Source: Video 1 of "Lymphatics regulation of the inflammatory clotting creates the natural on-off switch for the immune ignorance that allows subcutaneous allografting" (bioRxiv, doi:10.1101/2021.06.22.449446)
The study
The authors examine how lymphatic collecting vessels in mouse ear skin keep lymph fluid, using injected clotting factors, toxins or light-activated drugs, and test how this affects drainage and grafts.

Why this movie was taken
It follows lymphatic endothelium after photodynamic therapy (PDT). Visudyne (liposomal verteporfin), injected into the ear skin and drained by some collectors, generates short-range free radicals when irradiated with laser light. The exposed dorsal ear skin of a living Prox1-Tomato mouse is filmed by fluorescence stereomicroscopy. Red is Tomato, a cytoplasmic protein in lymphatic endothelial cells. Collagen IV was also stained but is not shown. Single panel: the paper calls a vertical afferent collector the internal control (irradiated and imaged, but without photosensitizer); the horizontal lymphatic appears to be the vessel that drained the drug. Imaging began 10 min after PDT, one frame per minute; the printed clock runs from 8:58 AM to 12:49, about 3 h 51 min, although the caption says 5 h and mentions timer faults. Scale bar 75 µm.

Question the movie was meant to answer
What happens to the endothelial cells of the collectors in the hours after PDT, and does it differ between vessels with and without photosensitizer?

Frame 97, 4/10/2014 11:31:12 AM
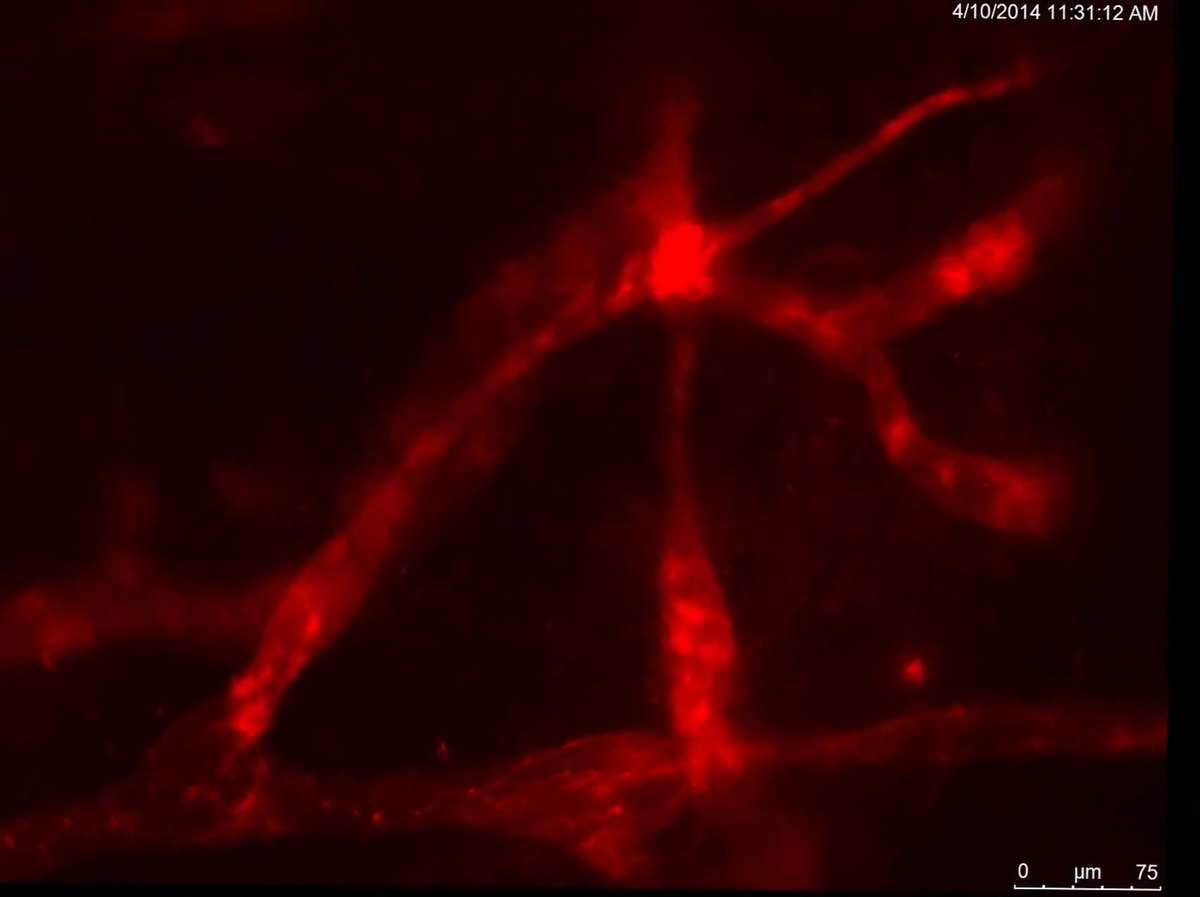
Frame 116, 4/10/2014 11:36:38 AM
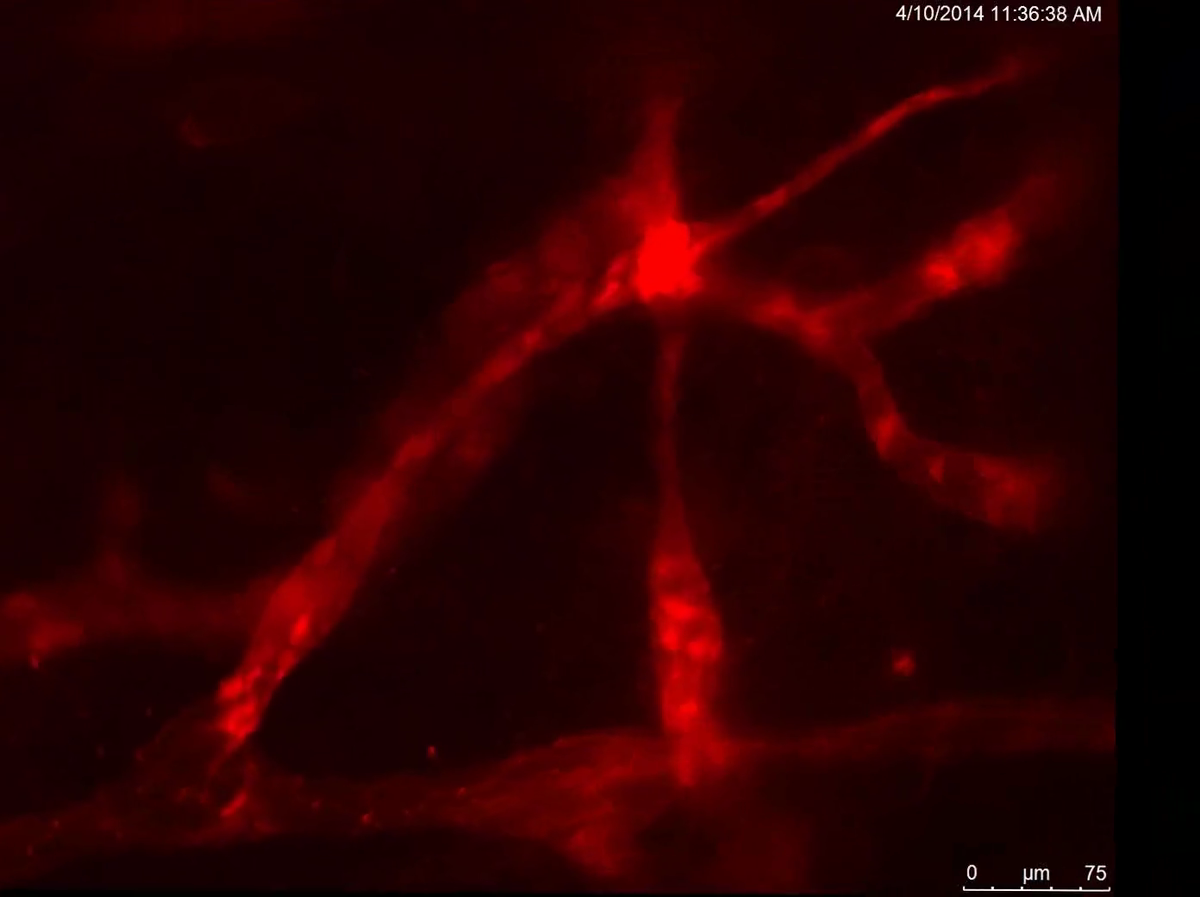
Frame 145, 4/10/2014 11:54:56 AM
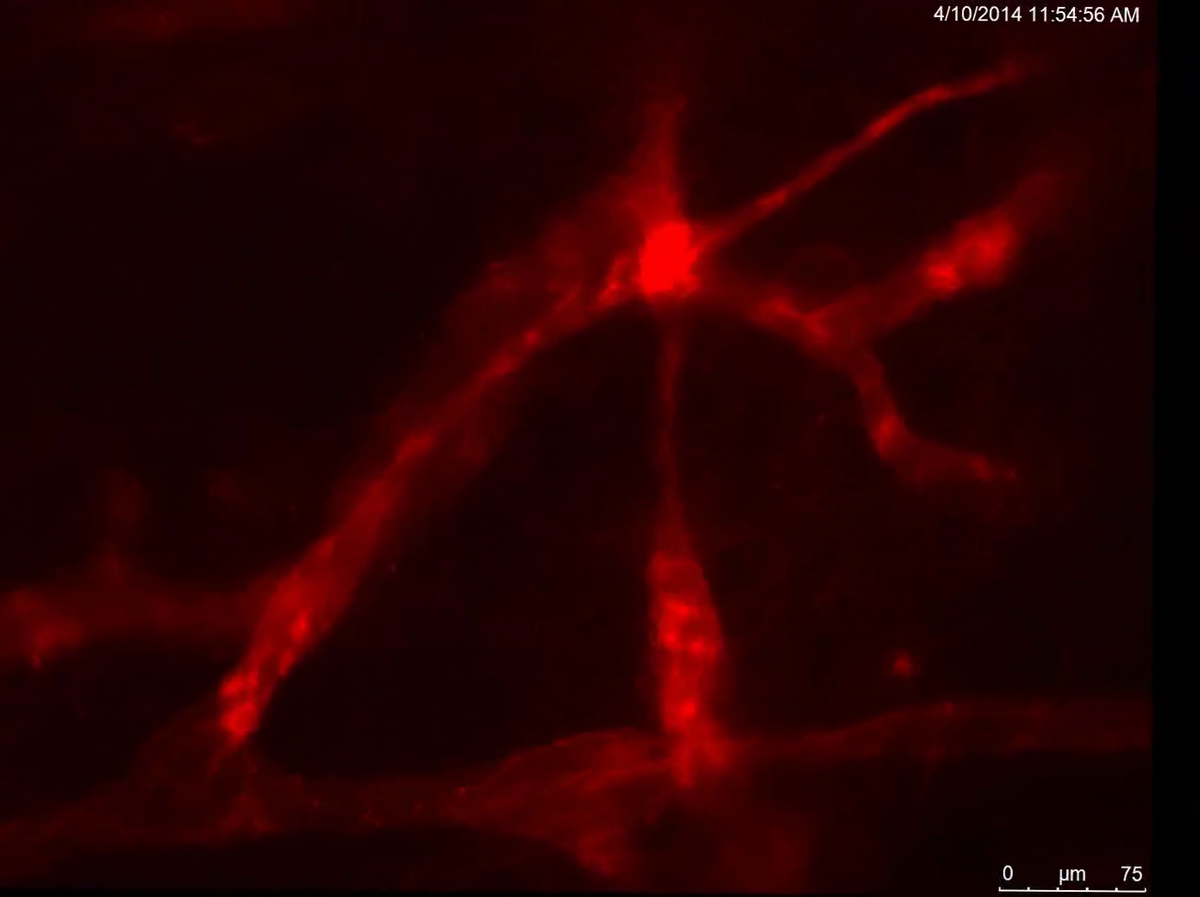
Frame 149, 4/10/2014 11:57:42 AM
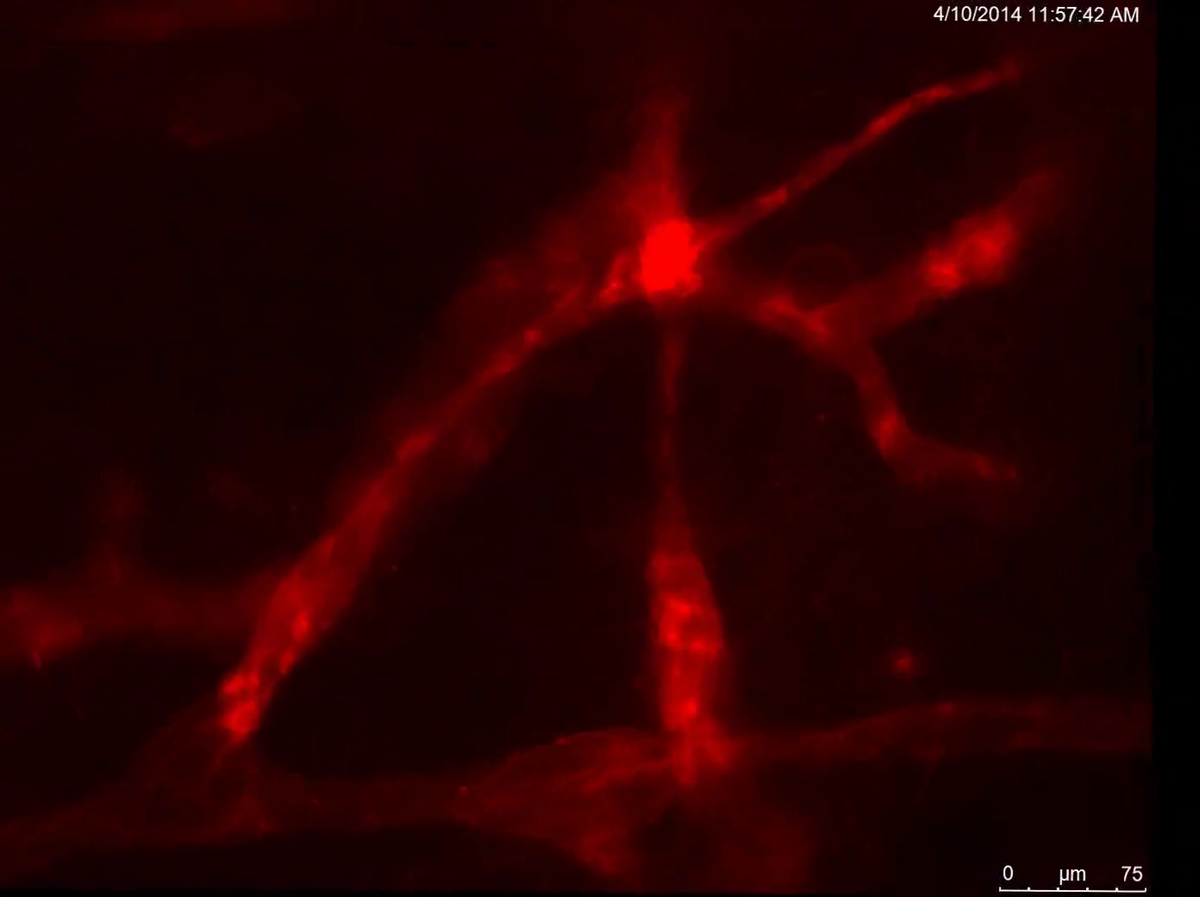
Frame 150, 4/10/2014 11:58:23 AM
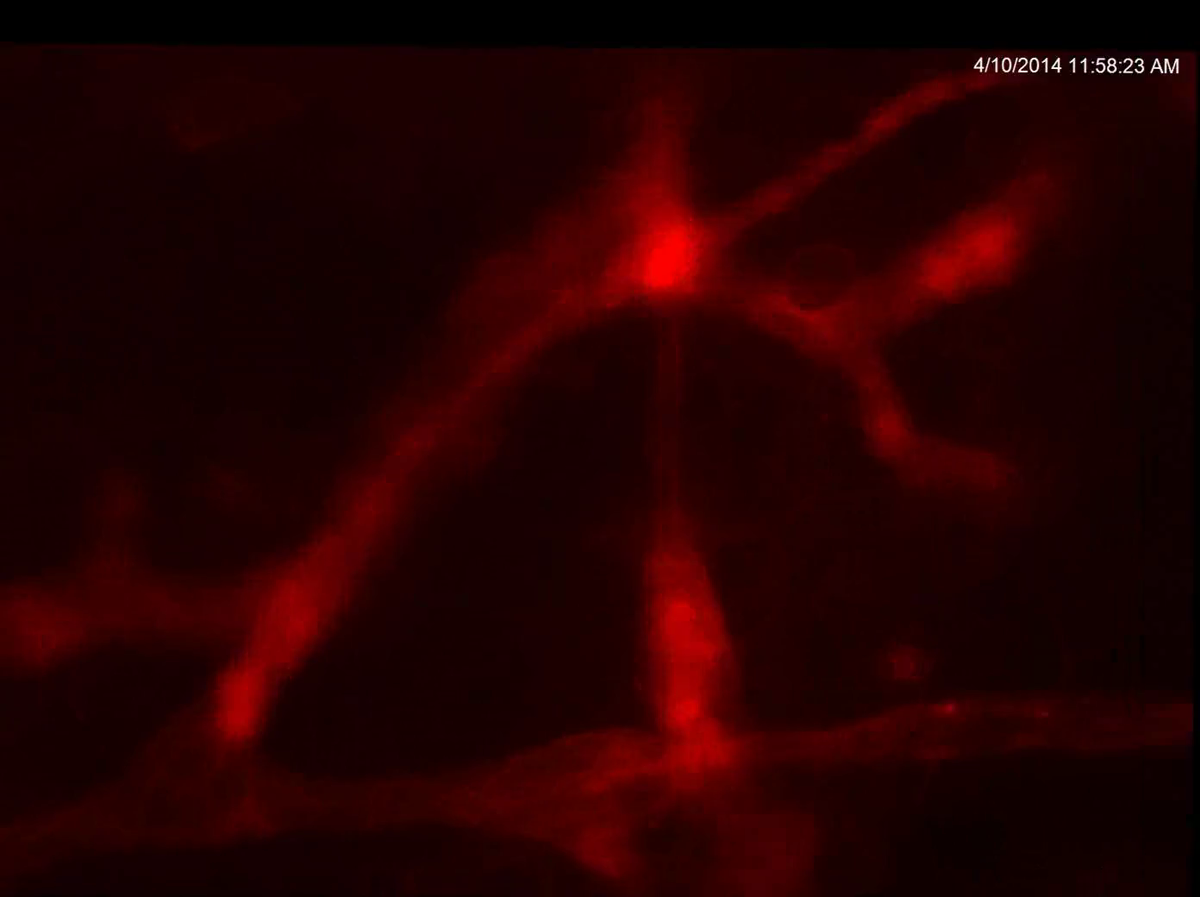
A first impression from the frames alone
A whole branch end loses its Tomato late and almost together, stopping at the bend. Seen: this end is a broad, bright tube in every sheet through frame 133. By frame 139 it is a thin, dim remnant, while the bend, the sister branch and the control afferent keep their signal. Several neighbouring cells held their cytoplasm for hours and then lost it within a few frames, so the loss looks coordinated, unlike the scattered single-cell losses at the arch's foot. Known: membrane rupture releases soluble cytoplasmic protein. Inference: possible causes are a local drug dose just above threshold, lysis passing from cell to cell, or mechanical or ischaemic stress at a blind or deep end. A slow dose effect would not by itself explain such synchrony. The abrupt stop at the bend suggests a valve, a change of vessel type or a drug boundary there.

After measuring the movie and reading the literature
A lymphatic side-branch end dies late, in steps
In one light-treated mouse ear, the far end of one of two neighbouring lymphatic side branches lost its red cell marker for good late in the film, in at least three steps rather than all at once, and the authors' own Figure 7A already points an arrowhead at it as a place of cell death.

Limits first. This is one branch end in one animal, with no death dye, verteporfin image or z-stack, and no other movie that could repeat it. The steepest fall, at frames 136-137, coincides with a whole-frame step, and the branch end is sensitive to focus: its core dropped 24% by frame 110 and partly recovered.

Even so, the end does lose its Tomato for good. Core signal was 84 at frame 129, 51 at 136, 7.5 at 138 and 9.5 at the last frame. At 136-137 the sister branch fell 3.5% and an isolated star-shaped cell 11%, while the core fell 56%; in the next frame neither of those fell and the core dropped again. Refocusing at 150-151 partly restored the star cell but not the core. Signal summed over the end and margin fell by more than half. Of the two side branches, only this one lost its end.

"Almost together, stopping at the bend" is weaker. Three regions went at three times: a small cell near the bend from frame 131, the broad end over 130-138, and an upper-wall strip beyond the bend at 185-195. Only after that does the limit lie near the bend. In the end, 2,572 of 3,250 sampled pixels crossed half-loss at frame 137, but the start of loss varied from about 127 to 136 by position. Cell borders are not visible, so the patch could be one or two blurred cells or several.

One cell at the arch's foot, 404 um away, began to fade at the same frame, 131, as the small branch cell. Chance, a hidden time gap or a shared trigger could explain it; contact between cells is not needed. Duration is uncertain: the clock says 3 min, but its 2.7 s steps do not fit the amount of tissue change, and the legend admits timer faults; 9-14 min is likelier.

The best reading, inferred rather than shown, is delayed PDT necrosis of a few cells. How drug reached this branch is unexplained. The authors already mark the place: the 160 min panel of Fig. 7A shows the end reduced to a remnant, with an arrowhead for necrosis, although the text around it does not discuss it. Their earlier paper found dead draining lymphatics joined to living non-draining ones. In cultured endothelium, photodynamic death spreads at about 20 um/h, too slow for this patch. What is left as new is a late, staged time course in a single branch end.

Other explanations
(a) Death passing between neighbouring cells: about 10%. FOR: contiguous patch; the small cell nearer the bend goes first; loss starts earlier at the top than the bottom of the end. AGAINST: loss starts early at both ends, not as one front from the bend; an intervening strip lasts about 50 frames longer; a distant cell starts at the same frame. (b) Only one or two large, blurred cells: not exclusive with the best explanation, about 30%; no borders are visible. (c) Focus shift alone: under 5%; see the 136-138 comparison. A focus or time step probably does sharpen the drop at 137. (d) Collapse or movement out of depth without leakage: about 5%; no z-stack, cannot be run. (e) Imaging light acting on residual photosensitizer: about 10%. FOR: the losses at 131-138 and 185-195 fall at the end of, and within, the two short-clock-step stretches. AGAINST: those are probably not real fast imaging, and control vessels survived. (f) Surgical, mechanical or ischaemic stress: about 5%; untested. (g) Bleaching: under 2%; neighbours persist.

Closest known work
Nearest: PMC3978193 (opened by keyword; same group): verteporfin PDT in mouse ear; propidium-iodide-positive nuclei at 1.5 h in draining lymphatics, connected non-draining lymphatics negative. Same: PDT necrosis and dead/alive limits at connections. Left as new: only the late, staged time course in one side branch. PMC3402439 (opened): confined photo-oxidative insult in cultured endothelium, death spreading through gap junctions at about 20 um/h; in vitro and much slower than this patch of about 50 um. PMC4496347 (opened): bystander apoptosis after single-cell PDT in coupled tumour cells. PMC11947162 (opened): ferroptosis spreading across membrane contacts; no PDT, no lymphatic. PMC8533914 (abstract only): PDT bystander killing through hemichannels in melanoma.

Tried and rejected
Focus or drift as the sole cause: rejected by comparing the step at 110 with 136-138, integrated signal and refocus. Bleaching: rejected by neighbours. Wave from the bend: no single front, but start times are not uniform. Whole-film map of abrupt loss: largest apparently true patch in the treated vessel about 218 um2, but clock, scale bar, edges and refocus contaminate it (an arch patch of about 2,400 um2 appears at the 145-150 refocus), so it is not used to claim unusual synchrony. First foot-cell box missed the cell; redone at its measured centre. Death within seconds: not claimed, clock unreliable. Correction to my first report: sister sharpness range is 5.5-6.7, not 5.5-6.3, and the whole-frame step at 137 had been understated. Not run: whether frames 130-131 hide a time gap; frame differences there are ordinary (0.39, 0.57), which neither shows nor excludes one.

